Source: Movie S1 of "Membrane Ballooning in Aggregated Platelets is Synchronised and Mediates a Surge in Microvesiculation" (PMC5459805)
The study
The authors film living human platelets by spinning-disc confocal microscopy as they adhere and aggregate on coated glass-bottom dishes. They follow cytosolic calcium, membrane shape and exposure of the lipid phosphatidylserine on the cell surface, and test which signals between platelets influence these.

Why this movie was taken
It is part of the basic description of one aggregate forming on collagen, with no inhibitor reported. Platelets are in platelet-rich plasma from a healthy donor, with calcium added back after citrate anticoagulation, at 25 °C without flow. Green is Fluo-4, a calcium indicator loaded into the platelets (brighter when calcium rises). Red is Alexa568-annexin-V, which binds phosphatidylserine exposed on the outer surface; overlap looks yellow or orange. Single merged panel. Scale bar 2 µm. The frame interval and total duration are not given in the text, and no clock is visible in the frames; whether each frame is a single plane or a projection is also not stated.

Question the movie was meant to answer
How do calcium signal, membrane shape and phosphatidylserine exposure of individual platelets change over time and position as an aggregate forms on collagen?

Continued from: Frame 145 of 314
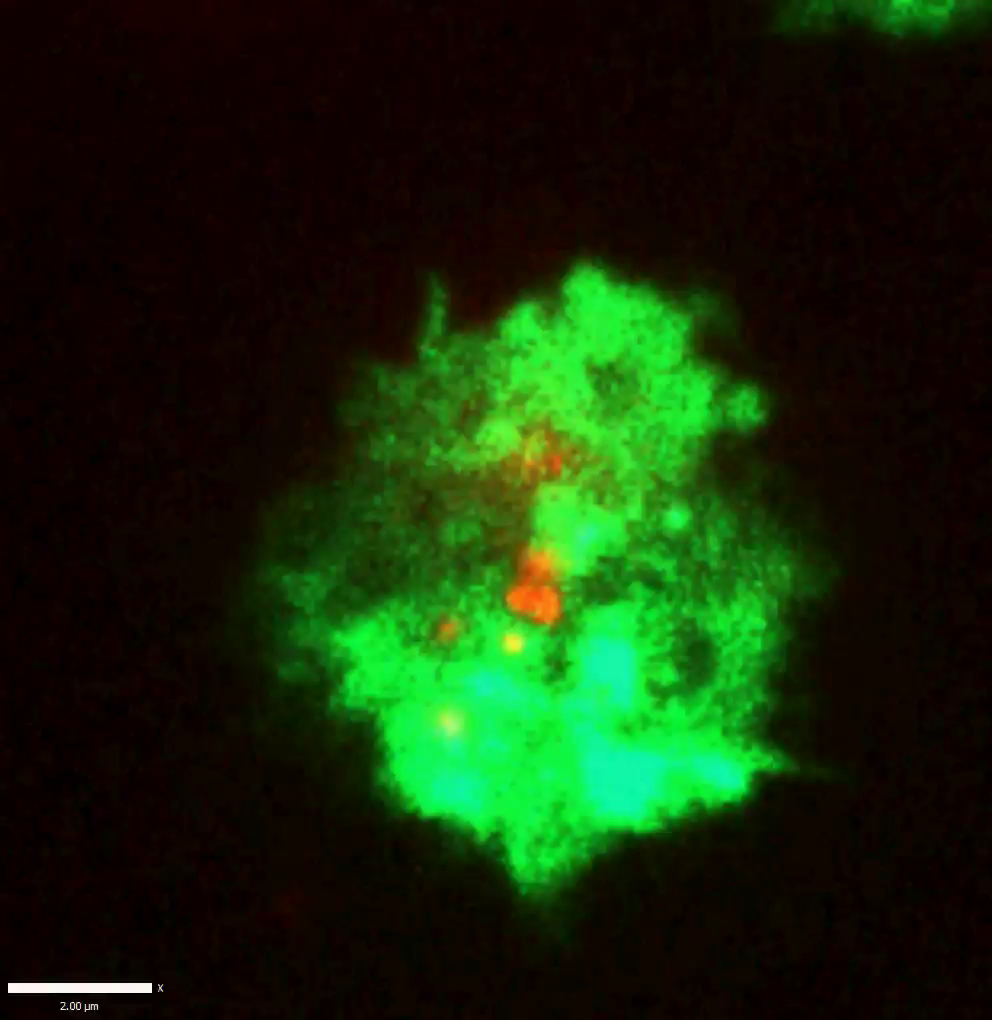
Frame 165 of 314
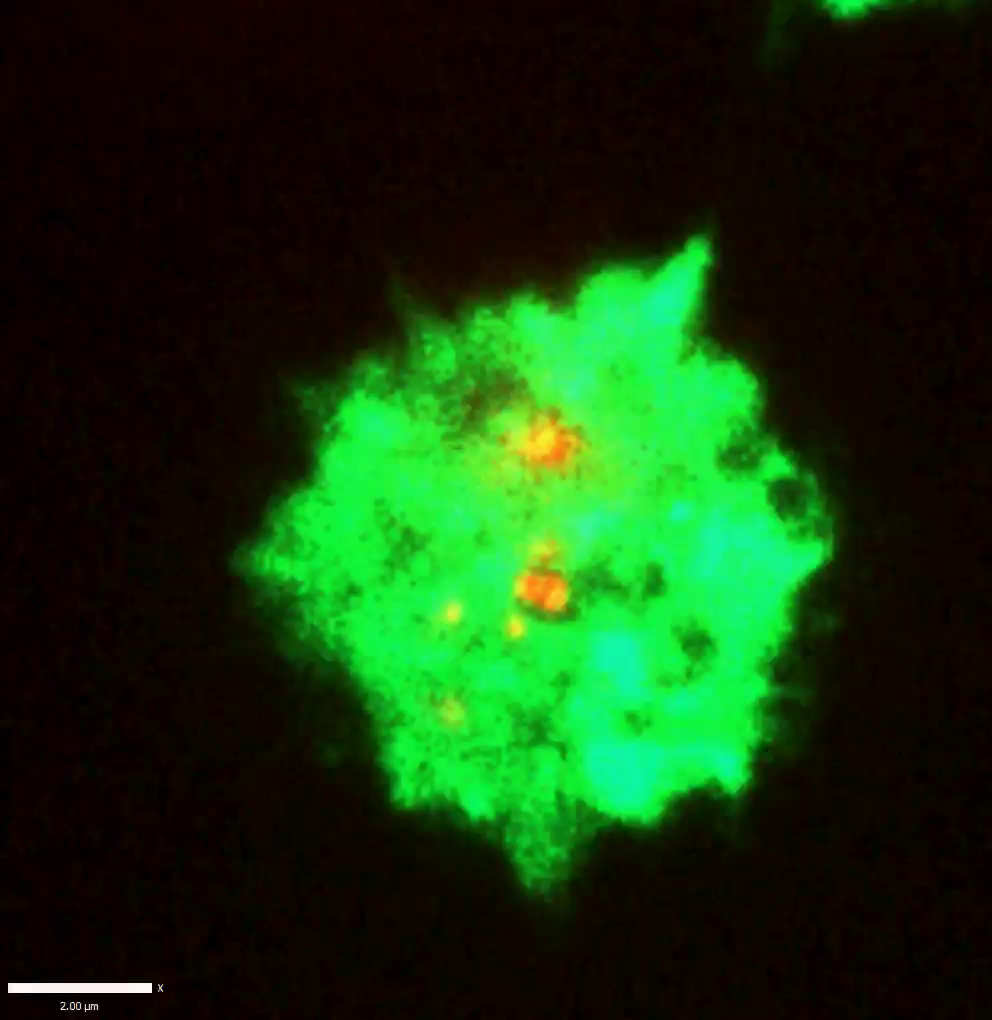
The platelets keep firing in sequence rather than settling into one shared calcium state. The right and left sides rise together early and fall. The upper-left and left platelets then saturate together (frame 151), followed by the top platelet (155), and later the upper-left and top fire together at frames 160 and 162 with a low frame between, while most of the left side stays dim apart from a small patch at 156. Finally the left side rises sharply as most of the aggregate goes high again. Passing on of secreted ADP or thromboxane could explain this order, but platelets refilling their stores at different times would too. Lasting saturation is now clearest in the lower-right core, while the lower-left core has softened.

The top platelet draws out a stable point even as its calcium swings, probably through actin remodelling. A round body about 0.6 µm wide at the upper-left edge brightens and dims in step with the upper-left platelet, so it probably shares that platelet's cytoplasm as a bleb or swollen filopodial tip; it lacks annexin-V and is lost by the end.

Annexin-V at the upper junction has sharpened from haze into a bright patch about 1 µm wide. The haze around it did not increase, so labelled membrane coming into focus explains this better than new exposure, though local scramblase activity remains possible. No whole platelet is labelled in this plane.

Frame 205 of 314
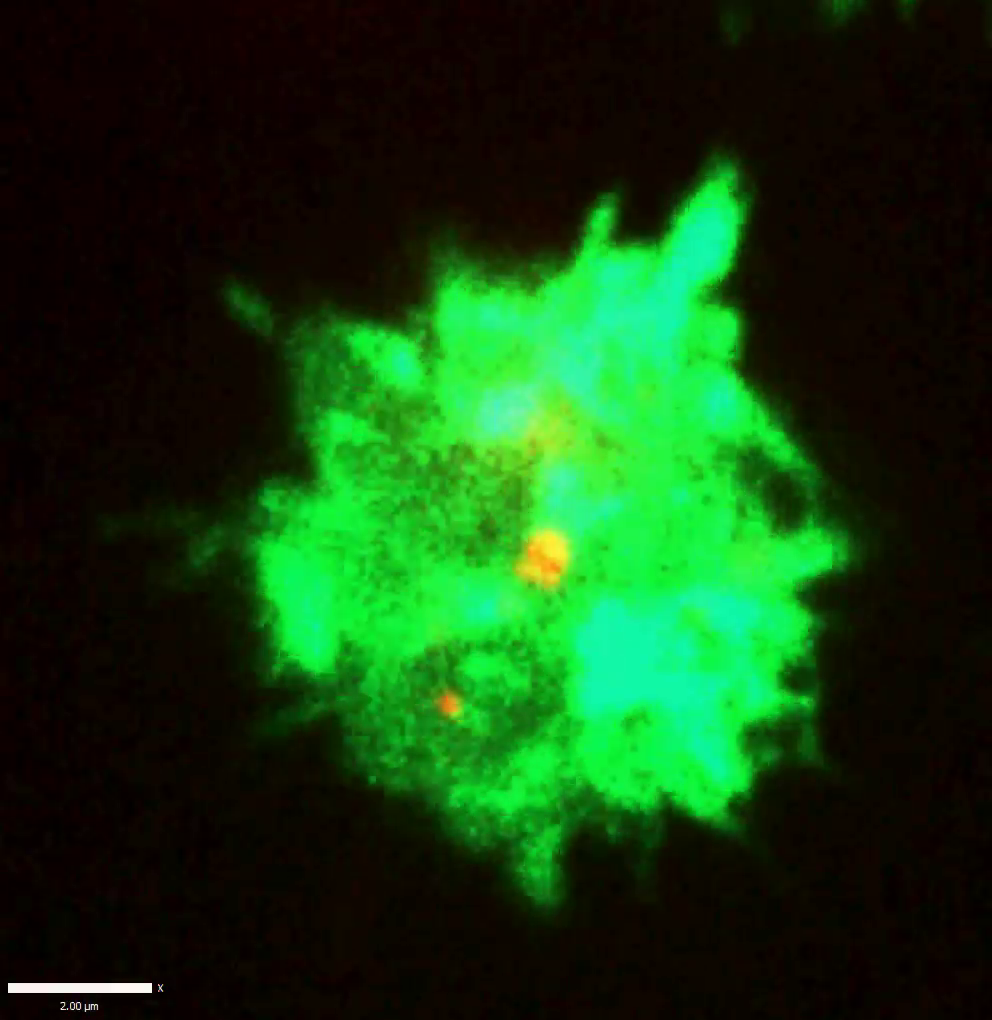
The aggregate has split into a right side and top that hold calcium high and a left side that keeps cycling. The lower-right core's saturated Fluo-4 area fluctuates from frame to frame but is larger around frames 195–200, which suggests calcium entry there is outpacing pumping. The left side dims from its upper part, brightens in a band, dims again, rises with nearly the whole aggregate near frame 192, then falls patchily, leaving the lower-left core darkest.

The top platelet's point lengthens into a thin process with a swollen tip, then fills and thickens into a Fluo-4-rich finger. Actin-driven extension followed by cytoplasm moving in would explain this.

Annexin-V at the upper junction strengthens until about frame 193, then fades within two or three frames just as filopodia appear at the top and left and the central cluster changes shape. The plane has probably moved toward the glass, so the fade does not show loss of exposure, and the filopodia need not be new. A stable phosphatidylserine-exposing region above this layer fits better than moving microvesicles. No whole platelet is labelled in this plane.

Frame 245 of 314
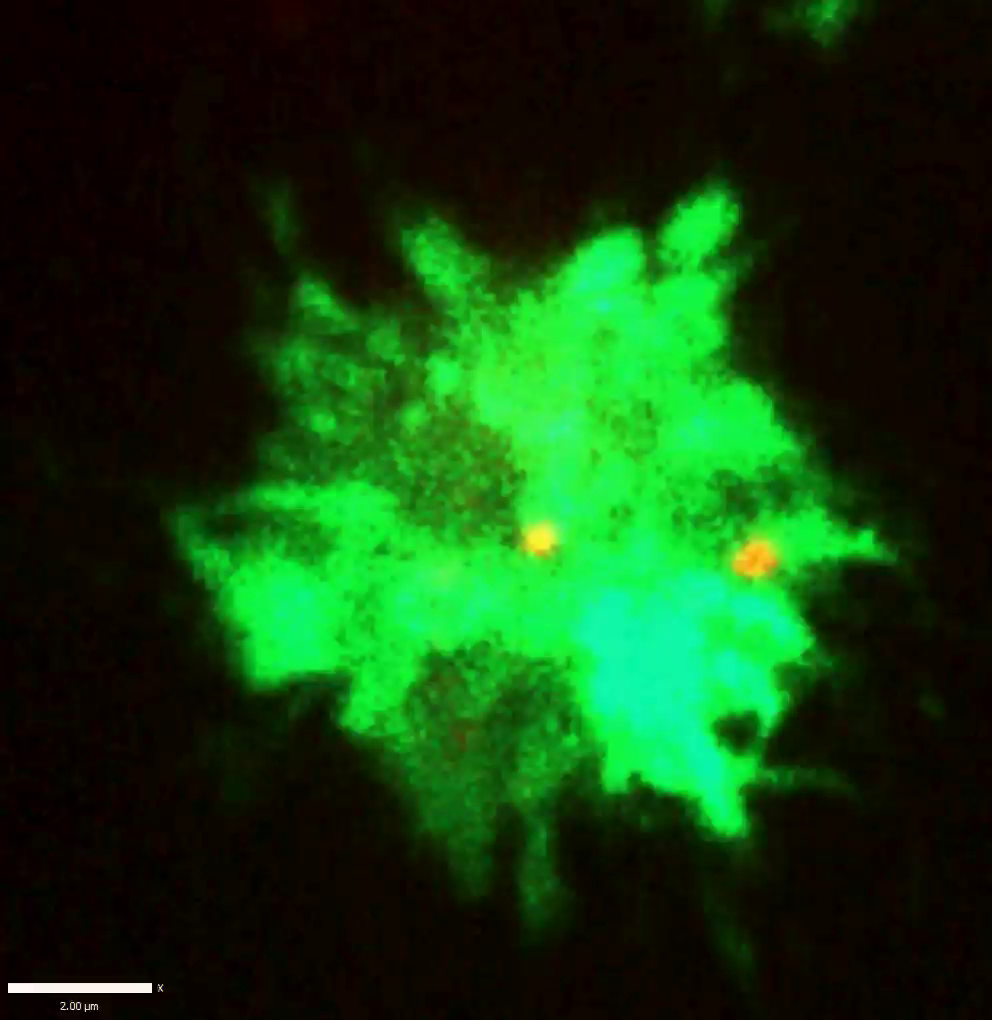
The lower-right core keeps its calcium high while platelets around it cycle, so the aggregate's calcium states remain divided. That core's saturated Fluo-4 area shrinks, then enlarges again, perhaps as entry regains the lead over pumping, and a point extends from its lower edge. The lower-left core instead darkens and stays low. The upper-left dims early, while the left side later brightens in a band. The right edge drops and refills within a few frames, another local transient. The top finger first lengthens, then looks shorter and thicker.

Annexin-V flared at the upper junction again (frames 210–214), so its fade was not lasting. From frame 215 it vanished as the central cluster shrank to one rounded body, a right-edge spot appeared and strengthened, and more filopodia came into view. The right spot lies where the early glass-side sphere sat beside the right neighbour, once slow drift is allowed for, so it is almost certainly that sphere returning to focus. The plane has therefore settled toward the glass, and the finger's shortening and some of the new points may belong to this layer rather than to remodelling. The saturated core still lacks broad surface labelling, so sustained calcium has not visibly sufficed for it.

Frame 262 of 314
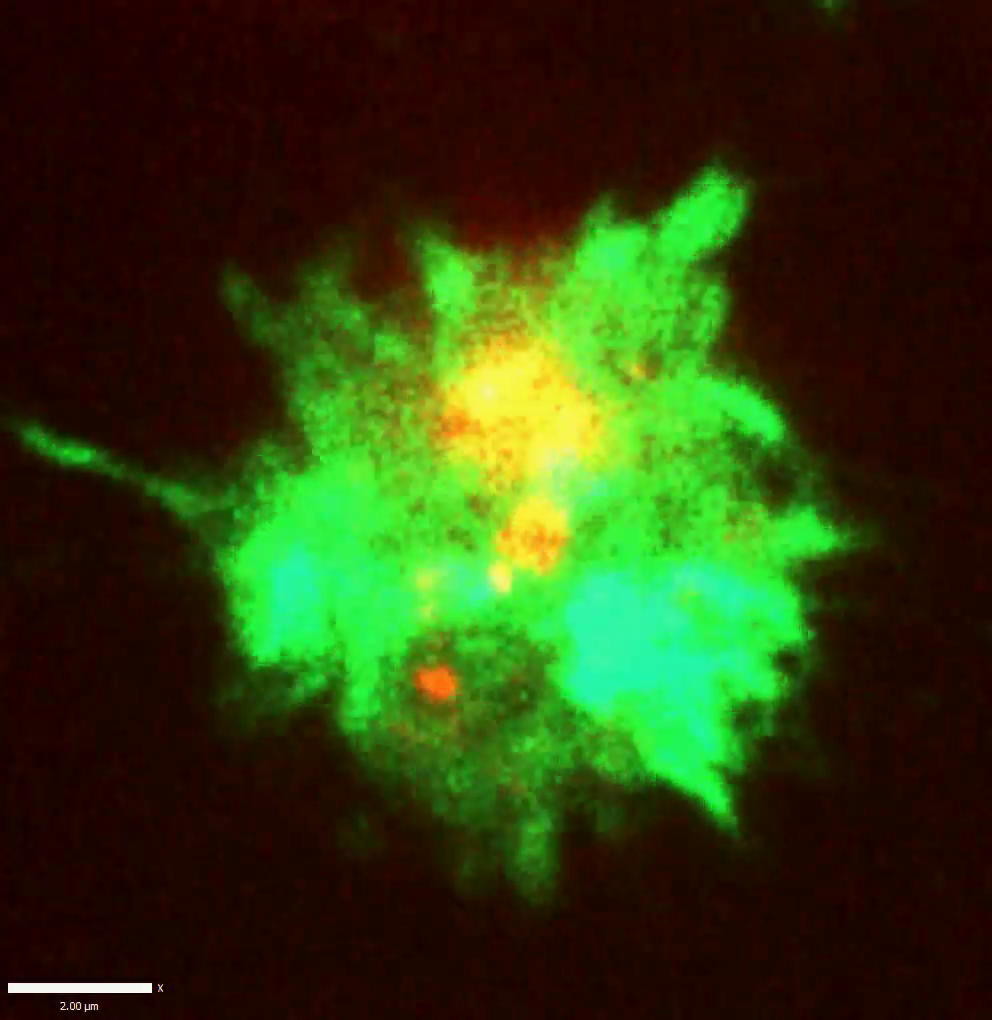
A nearly platelet-sized phosphatidylserine-positive body now comes into focus for the first time. At frames 248–249 annexin-V at the upper junction forms a bright, smooth dome about 2 µm wide, notched below and overlapping strong Fluo-4 at its upper side, while filopodia and the right-edge sphere are lost and a long process from the top appears. The plane has probably risen well above the glass, so the dome is likely one exposed platelet sitting over the adherent layer, the source of the persistent haze there. Scramblase activation in a high-calcium platelet would explain it, though tightly packed blebs remain possible. As the plane falls again the dome shrinks to a patch and nearly disappears by frame 255.

At frame 256 annexin-V signal in the empty medium almost triples within one frame, while Fluo-4 hardly changes. Detection settings have probably changed, so the broad patch afterwards and the stronger central cluster and lower-core spot do not show growing exposure.

The lower-right core stays saturated with Fluo-4 yet largely unlabelled, so high calcium still does not guarantee exposure. The left platelet ends with high calcium, and a thin process, about 3 µm long, extends from that side, while the lower-left core remains low.

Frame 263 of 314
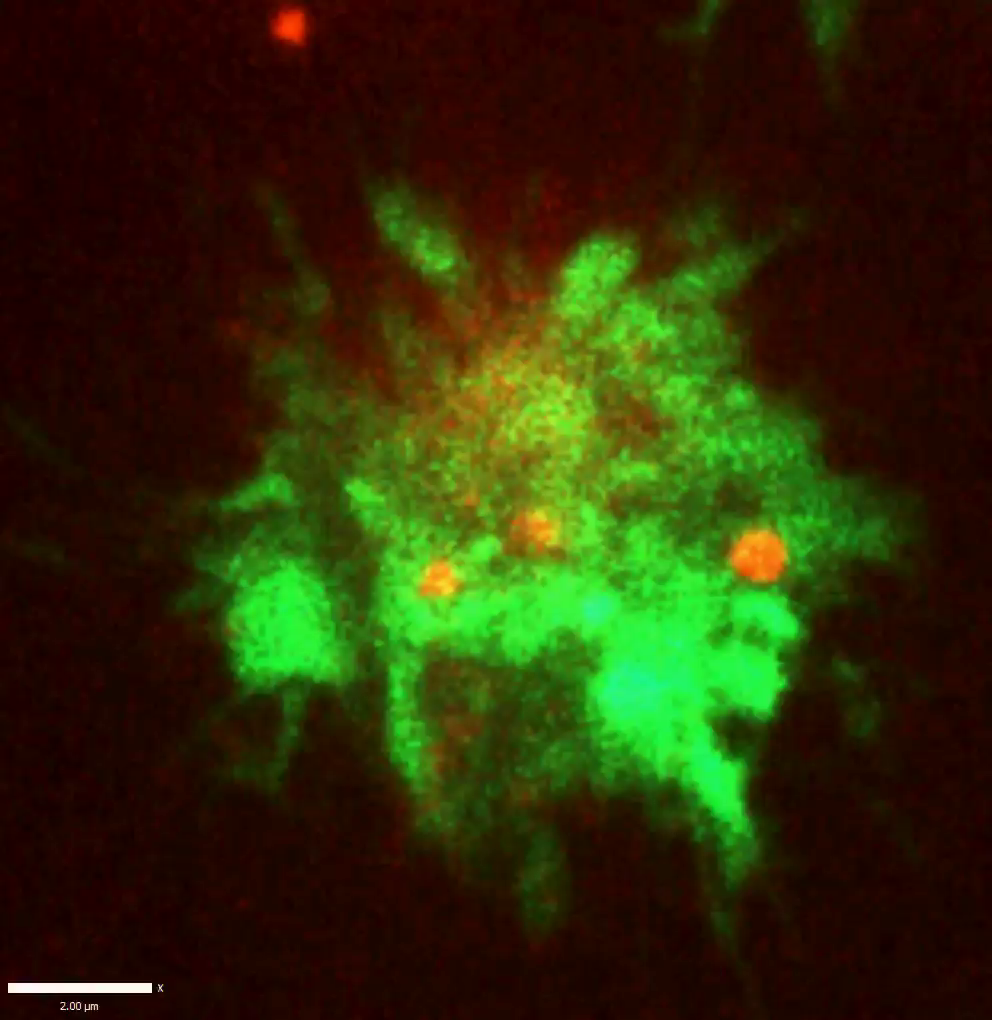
The aggregate is probably being seen at a different depth rather than reversing its phosphatidylserine exposure. In one frame the broad annexin-V patch at the upper junction falls to a haze, the right-edge sphere (about 0.8 µm) returns, the left process nearly vanishes and other fine filopodia appear, including some from neighbours. Annexin-V loss or lipid re-internalisation would hardly coincide with all of these. The haze fits out-of-focus light from an exposed platelet above a layer nearer the glass, which supports the earlier reading of its position.

In this layer the platelets look more individual: the left one is a compact, Fluo-4-rich body separated by a dim gap from the core. The lower-right core still has the highest calcium and the lower-left core stays low, so that division persists. Fluo-4 has weakened at the top and upper right, but a calcium fall cannot be separated from the focus change. Annexin-V here marks only rounded bodies, probably microvesicles or blebs, and the saturated core remains largely unlabelled.

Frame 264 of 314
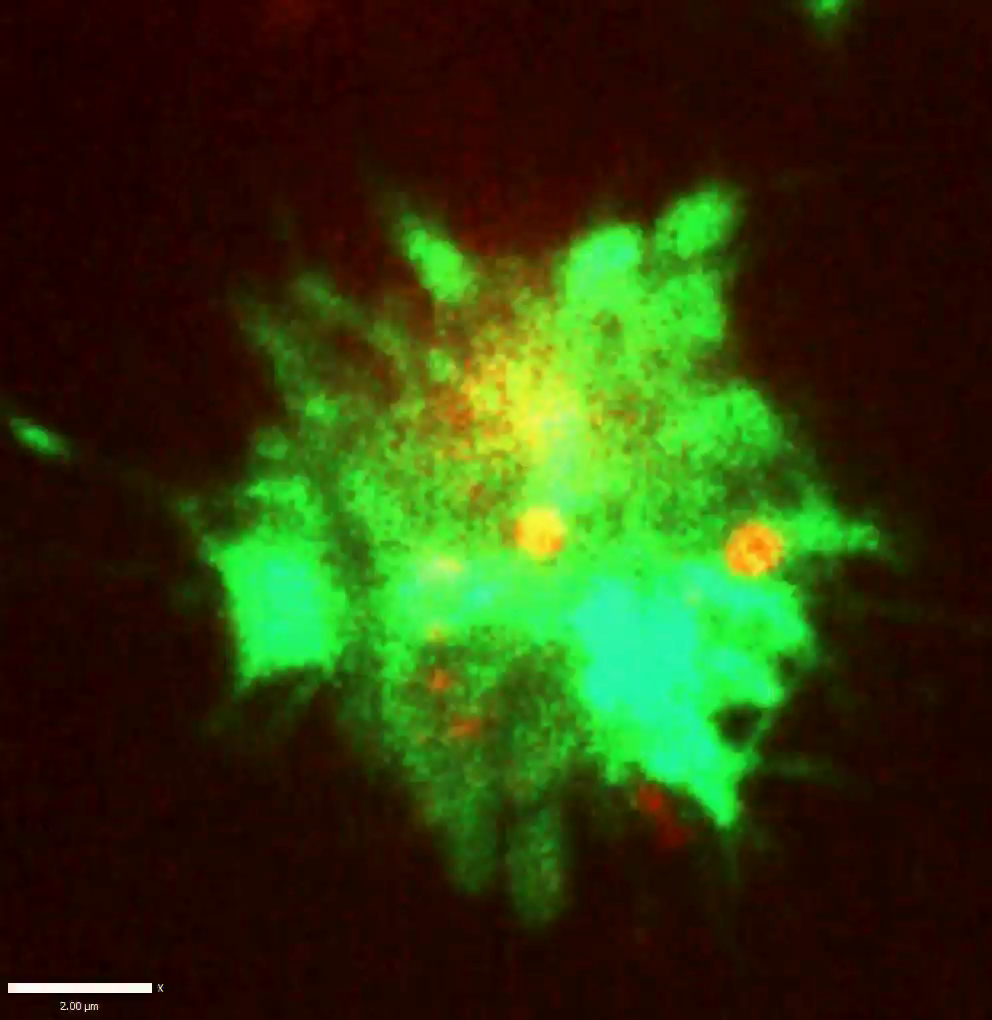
The aggregate is again probably being seen at a different depth, closer to the phosphatidylserine-exposing platelet. Annexin-V at the upper junction strengthens from haze, while the lower-core spot nearly vanishes, the central body becomes a sharp sphere, and neighbouring filopodia and a distant labelled sphere fade. Such linked changes within one frame support a stable exposed region passing through focus rather than rapid lipid flipping. Its yellow tint also depends on the stronger Fluo-4 there.

Fluo-4 rises across the top, upper right, left platelet and lower-right core, where the saturated area enlarges. The medium stays dark and the lower-left core remains low, so this is not uniform brightening. A shared calcium rise is possible, but the plane may simply cross thicker cytoplasm; the top's quick recovery makes its previous weakening likelier to be focus than calcium clearance.

The left platelet appears more angular, and a Fluo-4-rich swelling lies along a thin process beyond it, probably a filopodial tip. The lower-right core still lacks broad annexin-V labelling despite saturated Fluo-4.

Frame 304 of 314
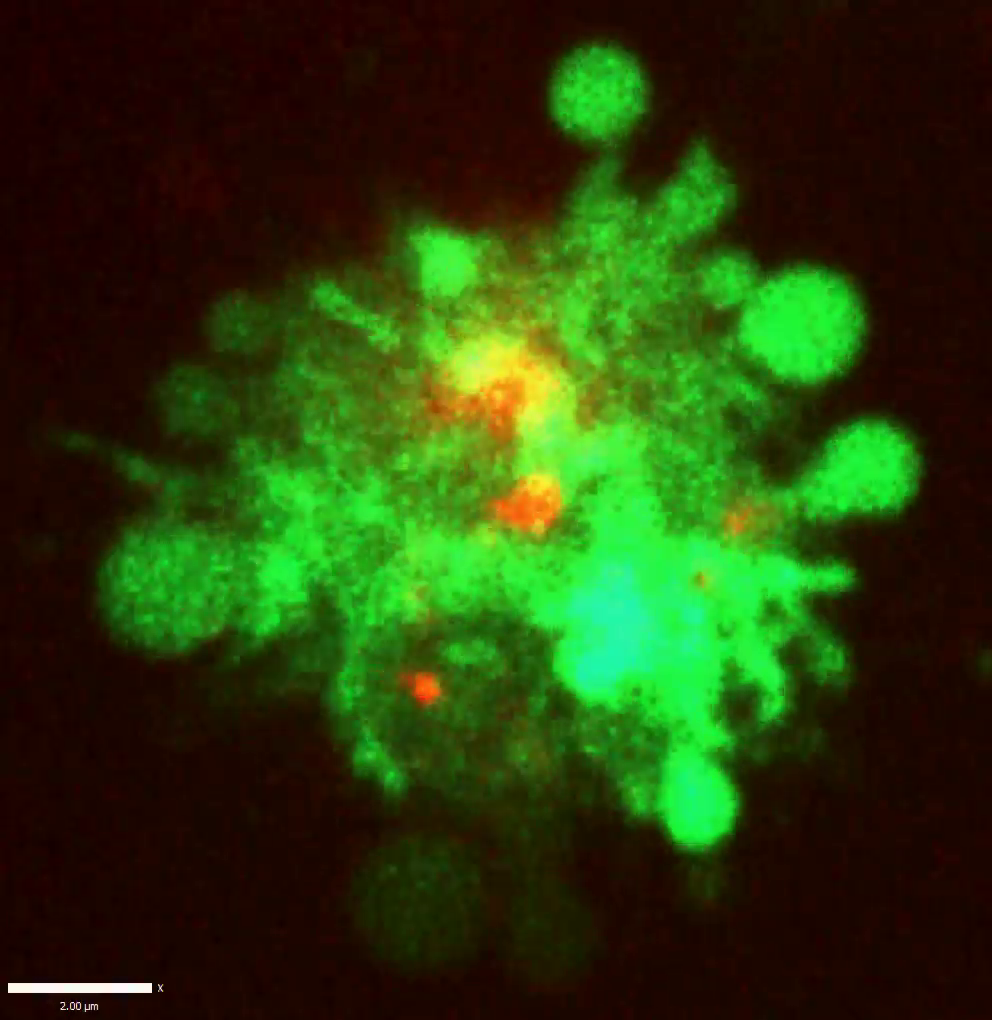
Membrane around the rim is now ballooning: it swells into smooth, cytoplasm-filled spheres, a different process from filopodium formation. Faint spheres round up below the aggregate first, from the tips of dim processes. The left platelet then pushes outward and rounds into a balloon about 1.9 µm wide. Within about ten frames a knob at the upper right grows to 1.8 µm, and the right process swells at its tip. The top process first lengthens, then swells at its tip within one frame of 296 into a sphere about 1.3 µm wide that soon looks detached in this plane. The point below the saturated core rounds up last. This growth from existing extensions argues against newly docked platelets. In other work, collagen-induced ballooning is driven by sodium, chloride and water entry [PMC6012506]; that is probably happening here.

Fluo-4 weakens in the left balloon as it enlarges, through dilution or falling calcium. Much of the aggregate also dims and the core's saturated area shrinks as the balloons grow.

Annexin-V persists at the upper junction, supporting stable exposure there; its slow weakening parallels that of the surrounding medium, so bleaching is a likelier cause than loss of exposure. The balloons remain unlabelled, so swelling here precedes or occurs without detectable phosphatidylserine exposure.

